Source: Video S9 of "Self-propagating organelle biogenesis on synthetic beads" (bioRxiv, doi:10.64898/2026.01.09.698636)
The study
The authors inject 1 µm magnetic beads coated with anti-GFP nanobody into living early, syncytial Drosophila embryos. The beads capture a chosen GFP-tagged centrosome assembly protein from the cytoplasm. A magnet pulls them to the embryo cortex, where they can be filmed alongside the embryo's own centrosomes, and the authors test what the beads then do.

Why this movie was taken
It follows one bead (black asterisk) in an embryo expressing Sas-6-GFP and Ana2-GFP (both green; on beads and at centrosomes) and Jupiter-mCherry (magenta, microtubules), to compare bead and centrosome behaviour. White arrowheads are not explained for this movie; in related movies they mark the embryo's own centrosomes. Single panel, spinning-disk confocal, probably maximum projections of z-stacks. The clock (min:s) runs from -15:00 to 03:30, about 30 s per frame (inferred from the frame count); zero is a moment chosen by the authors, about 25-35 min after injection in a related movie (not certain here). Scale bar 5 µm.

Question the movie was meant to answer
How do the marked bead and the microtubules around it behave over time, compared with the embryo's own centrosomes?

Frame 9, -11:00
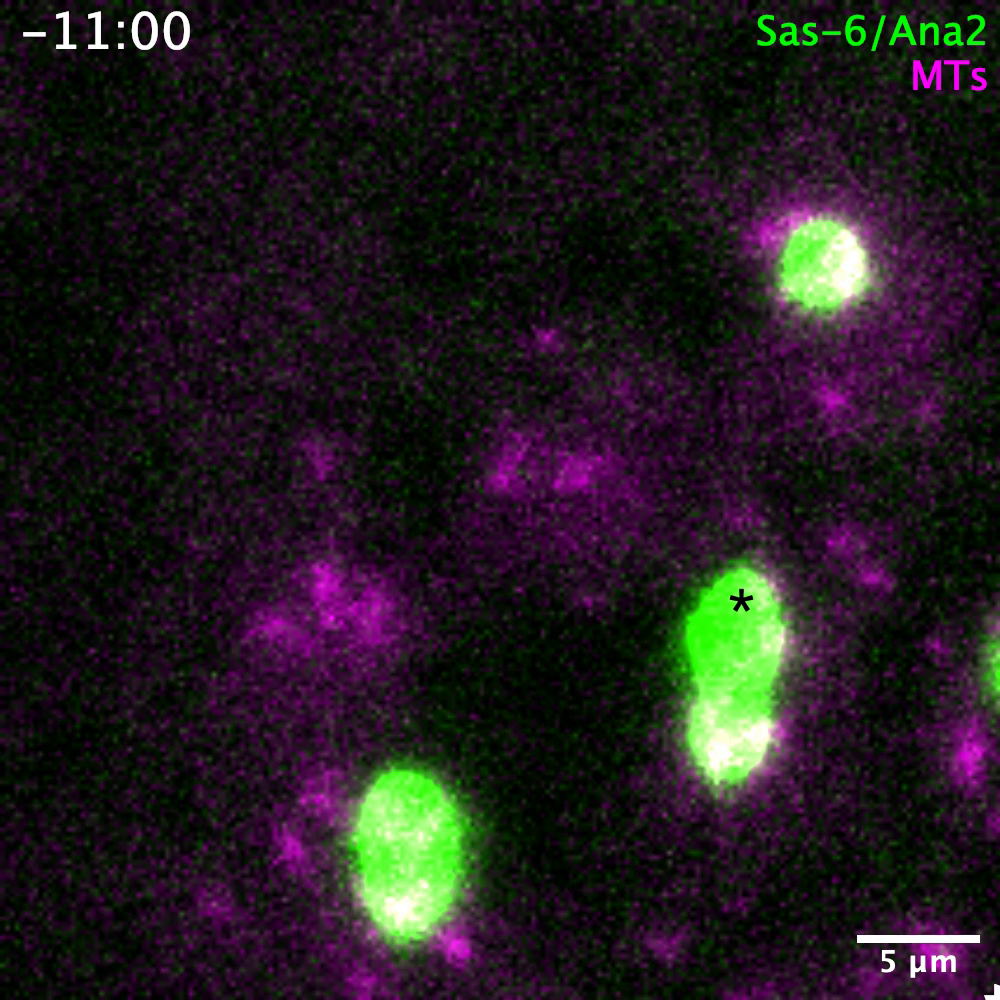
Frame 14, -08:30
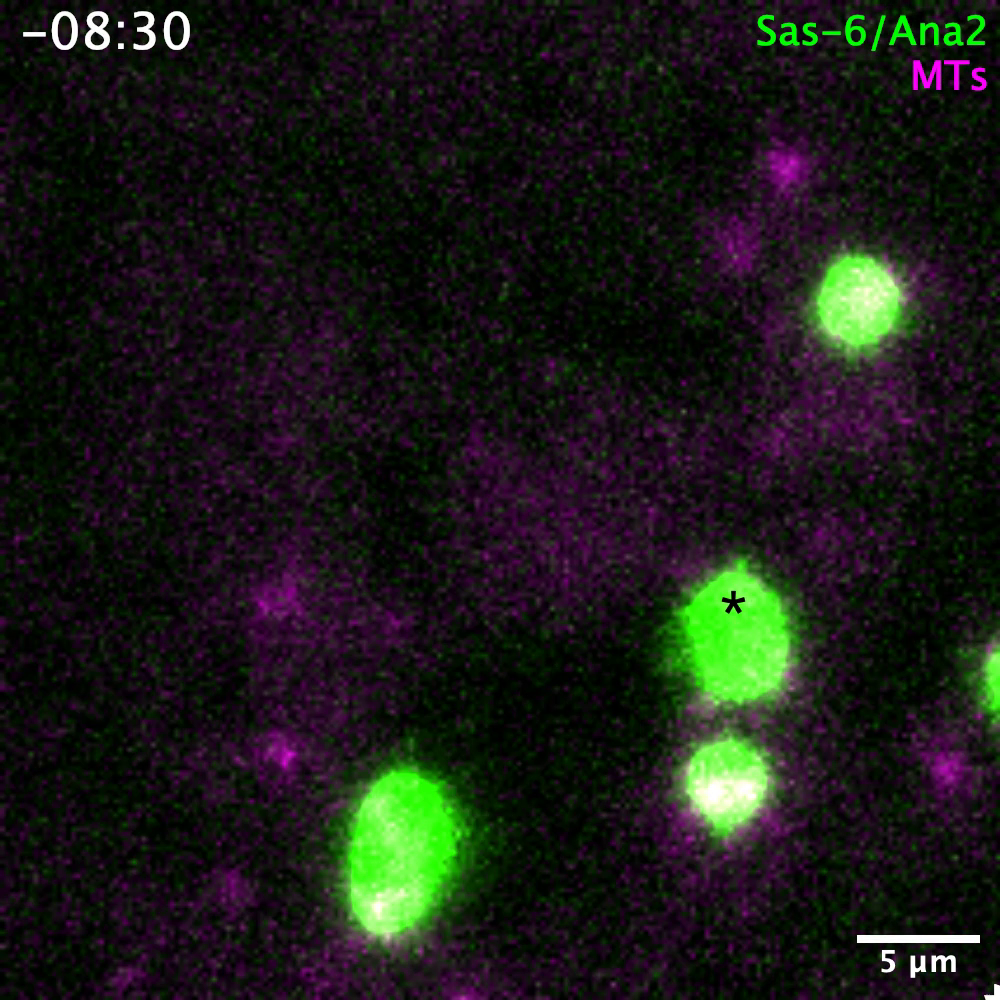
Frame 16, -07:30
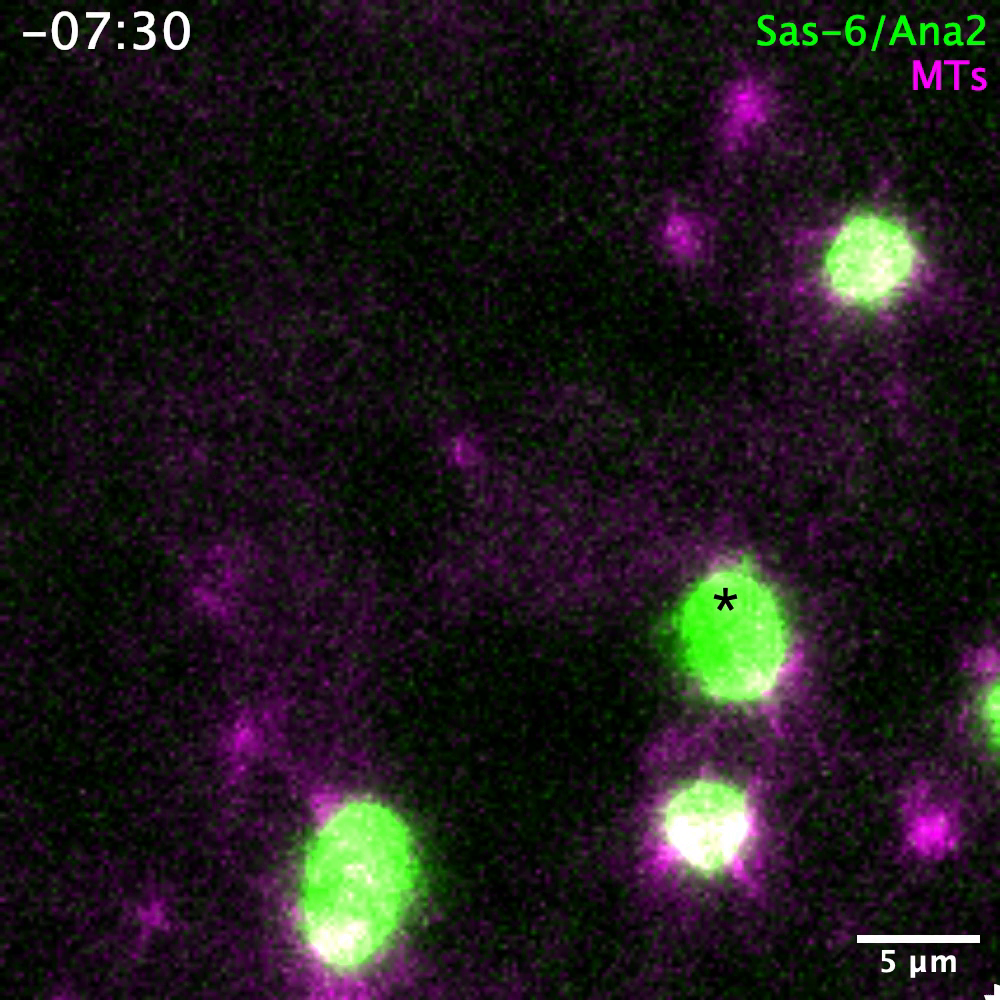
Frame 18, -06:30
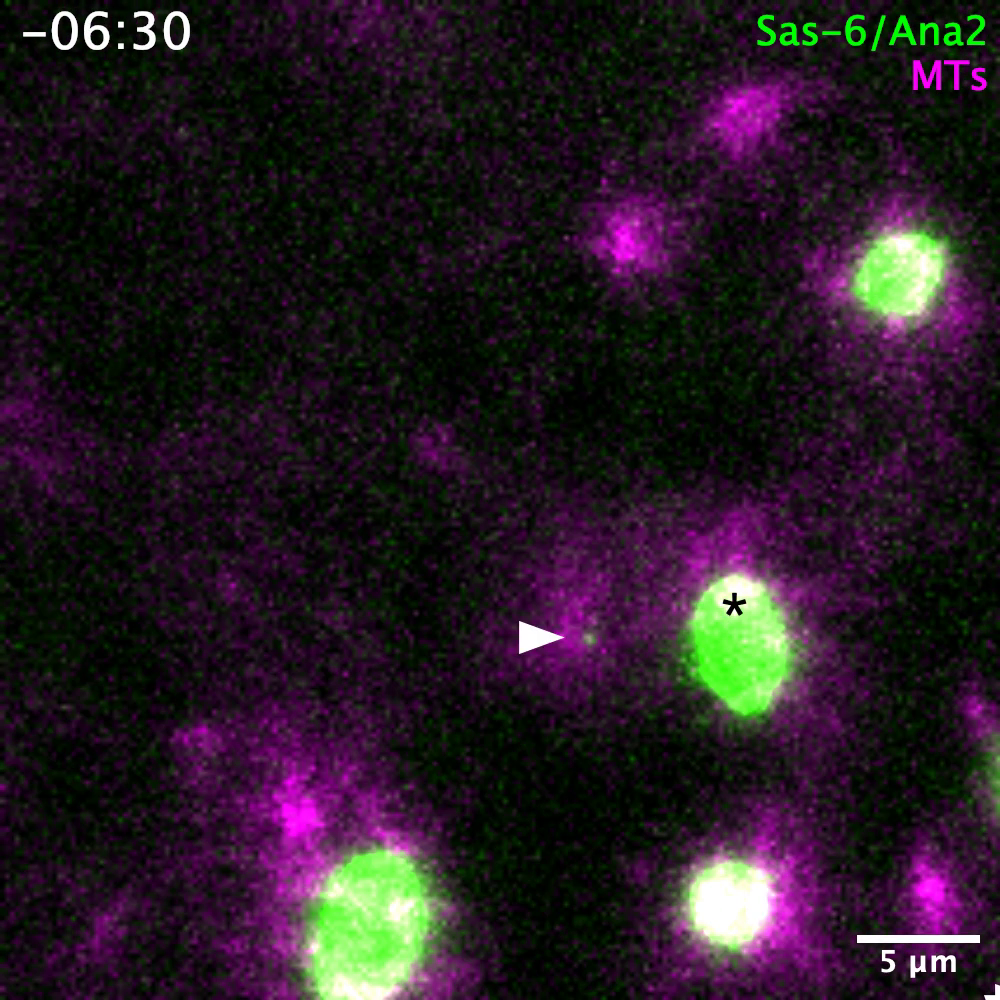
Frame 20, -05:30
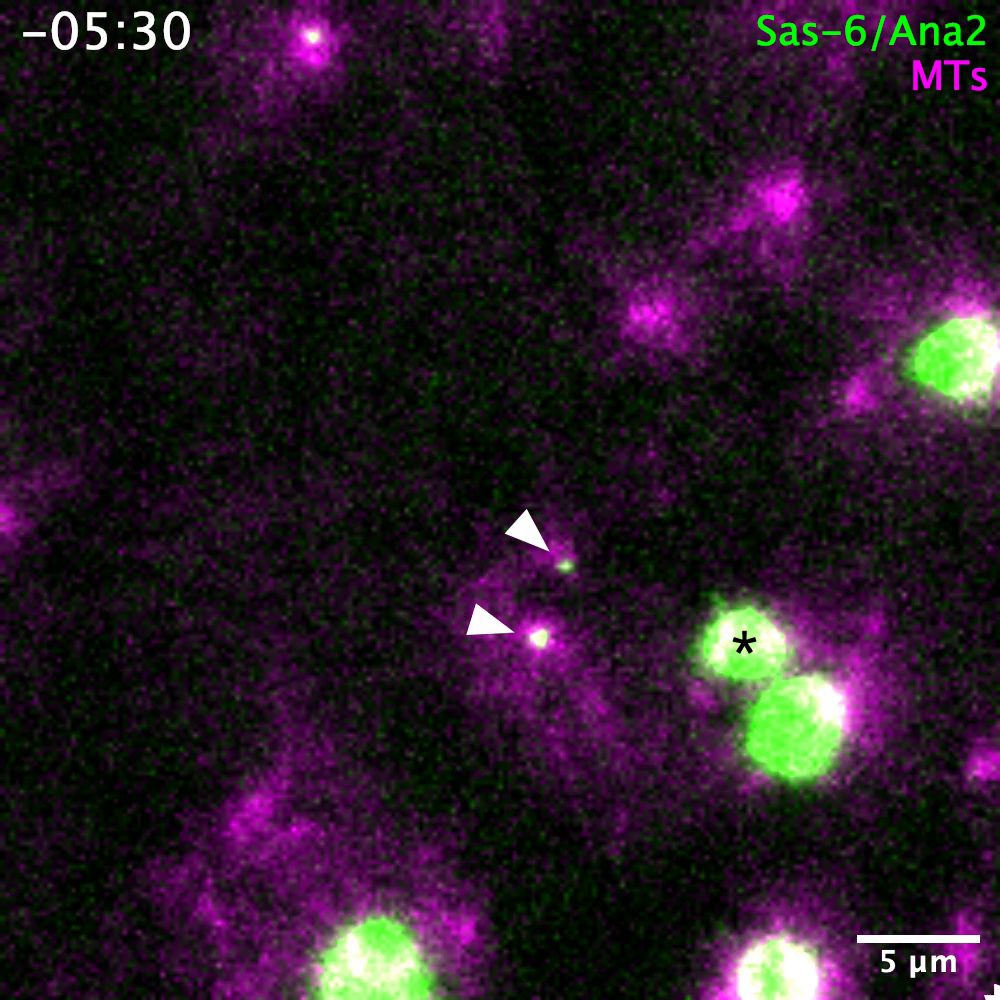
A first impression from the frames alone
Foci leave the beads with no detectable Sas-6/Ana2, keep organising microtubules, and later gain single Sas-6/Ana2 dots. Seen: foci separate from bead bodies from about -12:00, first without a Sas-6/Ana2 dot. Faint dots appear in several by -04:30 to -04:00, and most foci hold one clear dot by 03:30. They survive two falls in Jupiter without dispersing. Established: passive scaffold flares shed from centrosomes normally lose activity, whereas centrioles persist and recruit cartwheel proteins. Inference: beads may seed small centriole-like structures that are released immature and load Sas-6/Ana2 from the cytoplasm. If so, microtubule organisation precedes detectable cartwheel accumulation, and the bead acts as a nursery rather than as a centrosome. Better focus or a rising cytoplasmic GFP supply could explain part of the dot gain.

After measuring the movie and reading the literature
Bead-shed microtubule foci later gain centriole-protein dots
Small particles shed by protein-coated beads in fly embryos organise microtubules at first with little or no visible Sas-6/Ana2, and 7 of the 9 followed here carried a dot of these centriole proteins later, as the authors themselves report in another embryo.

What cannot be tested here comes first: there are no z-stacks or structural markers, the video is display-scaled, and focus could not be checked at frames 19-21 or after 33. The sample is nine foci in one embryo.

Within those limits the observation holds. Seven of nine foci carried a Sas-6/Ana2 dot by mitosis; two never did and faded. For four of the seven I could see the start without a clear dot. Two foci beside the upper-right bead, followed from about -10:00, stayed at or near noise until about -05:30 with bright microtubules, and averaging found no hidden dot before frame 21. Their links are partly by hand, but the vector between them is kept across the field shift. Only one focus was followed through both falls in Jupiter.

Four of five testable foci rose significantly between -05:30 and -03:00. None of seven changed detectably through mitosis, though errors are wide. Three of four rose again on exit. Only one focus passes all three tests. Endogenous dot area did not grow while the foci brightened at frames 22-28, green background was flat, and two foci stayed dark, so neither focus nor GFP supply explains the first rise well.

In Video S6 three of five tracked foci rose to about 140, one stayed dark until lost, and one track was too short. S4 and S8 show dim particles by eye. Counting foci in the Plk4-bead movie was not discriminating.

The authors already say this. Some particles organise microtubules with low Sas-6/Ana2, some acquire more, and others dissipate. Figure S3 shows particles born with 'essentially undetectable levels', one later carrying a tiny dot, and the Video S6 legend calls many 'born immature'. Figure 3F uses this movie for the bead pole only. The strongest evidence that these are not loose PCM is theirs: Plk4-depleted embryos have microtubule-organising beads but no particles, and Spd-2 beads make arrays without particles. They leave nine-fold symmetry open.

What I did not find is a single-particle time course; S14B gives pooled levels only. Rise, plateau and second rise would match Sas-6 growth at normal fly centrioles (PMC5881511), and the discussion's permissive S-phase nearly predicts it. That leftover is small and unproven.

Judgement: observation confirmed; immature-particle reading supported by the paper's controls, its mechanism untested in this movie; already in the source paper; low interest.

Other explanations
- Focus revealing constant dots: for it, endogenous dots appear with the field shift at about -06:00, and focus cannot be checked at frames 19-21 or after 33. Against, unclipped endogenous dot area does not grow during frames 22-28 while foci brighten, and F4 and L2 stay dark. About 5% as main cause; could affect onset and the last rise.
- Rising GFP supply: flat background, dark foci in same field. Under 3% as sole cause.
- Passive PCM flares: against, Figure 5A and S8, and the dot gain. Still possible for F4 and L2 (about 20% for those).
- Track swaps or captured centrioles: pair vector kept at frames 19-20; possible for single tracks (R1, R2, L4 early parts excluded). About 3% for the set.

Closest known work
- Source preprint 10.64898/2026.01.09.698636 (opened; no PMC id used): nearest; same phenomenon, reading and fates. Left over: only the finer time course.
- PMC5881511 (passages opened): Sas-6-GFP grows in early S-phase and plateaus into mitosis at normal fly-embryo centrioles; same shape, but not bead-born particles.
- PMC7328145 (passages opened): overexpressed Sas-6/Ana2 particles nucleate microtubules; there Sas-6/Ana2 makes the particle, here the visible dot comes after.
- PMC6398482 (search abstract only, not opened): Plk4 drives de novo MTOC formation in Xenopus extract.

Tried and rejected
Pooled per-frame detection mixes centrosomes with foci. Automatic back-tracking before about frame 20 jumped onto beads (L3, R1, R2, L4), and those stretches were dropped. F2 after frame 32 and F3 at 33 and 35 are unreliable; R1 at 38 lost its dot. Focus count in S1 not discriminating. Clipped endogenous peaks replaced by dot area. Not run: raw z-stacks and structural markers (unavailable); Plk4 RNAi movie not opened, judged from Figure 5A stills.

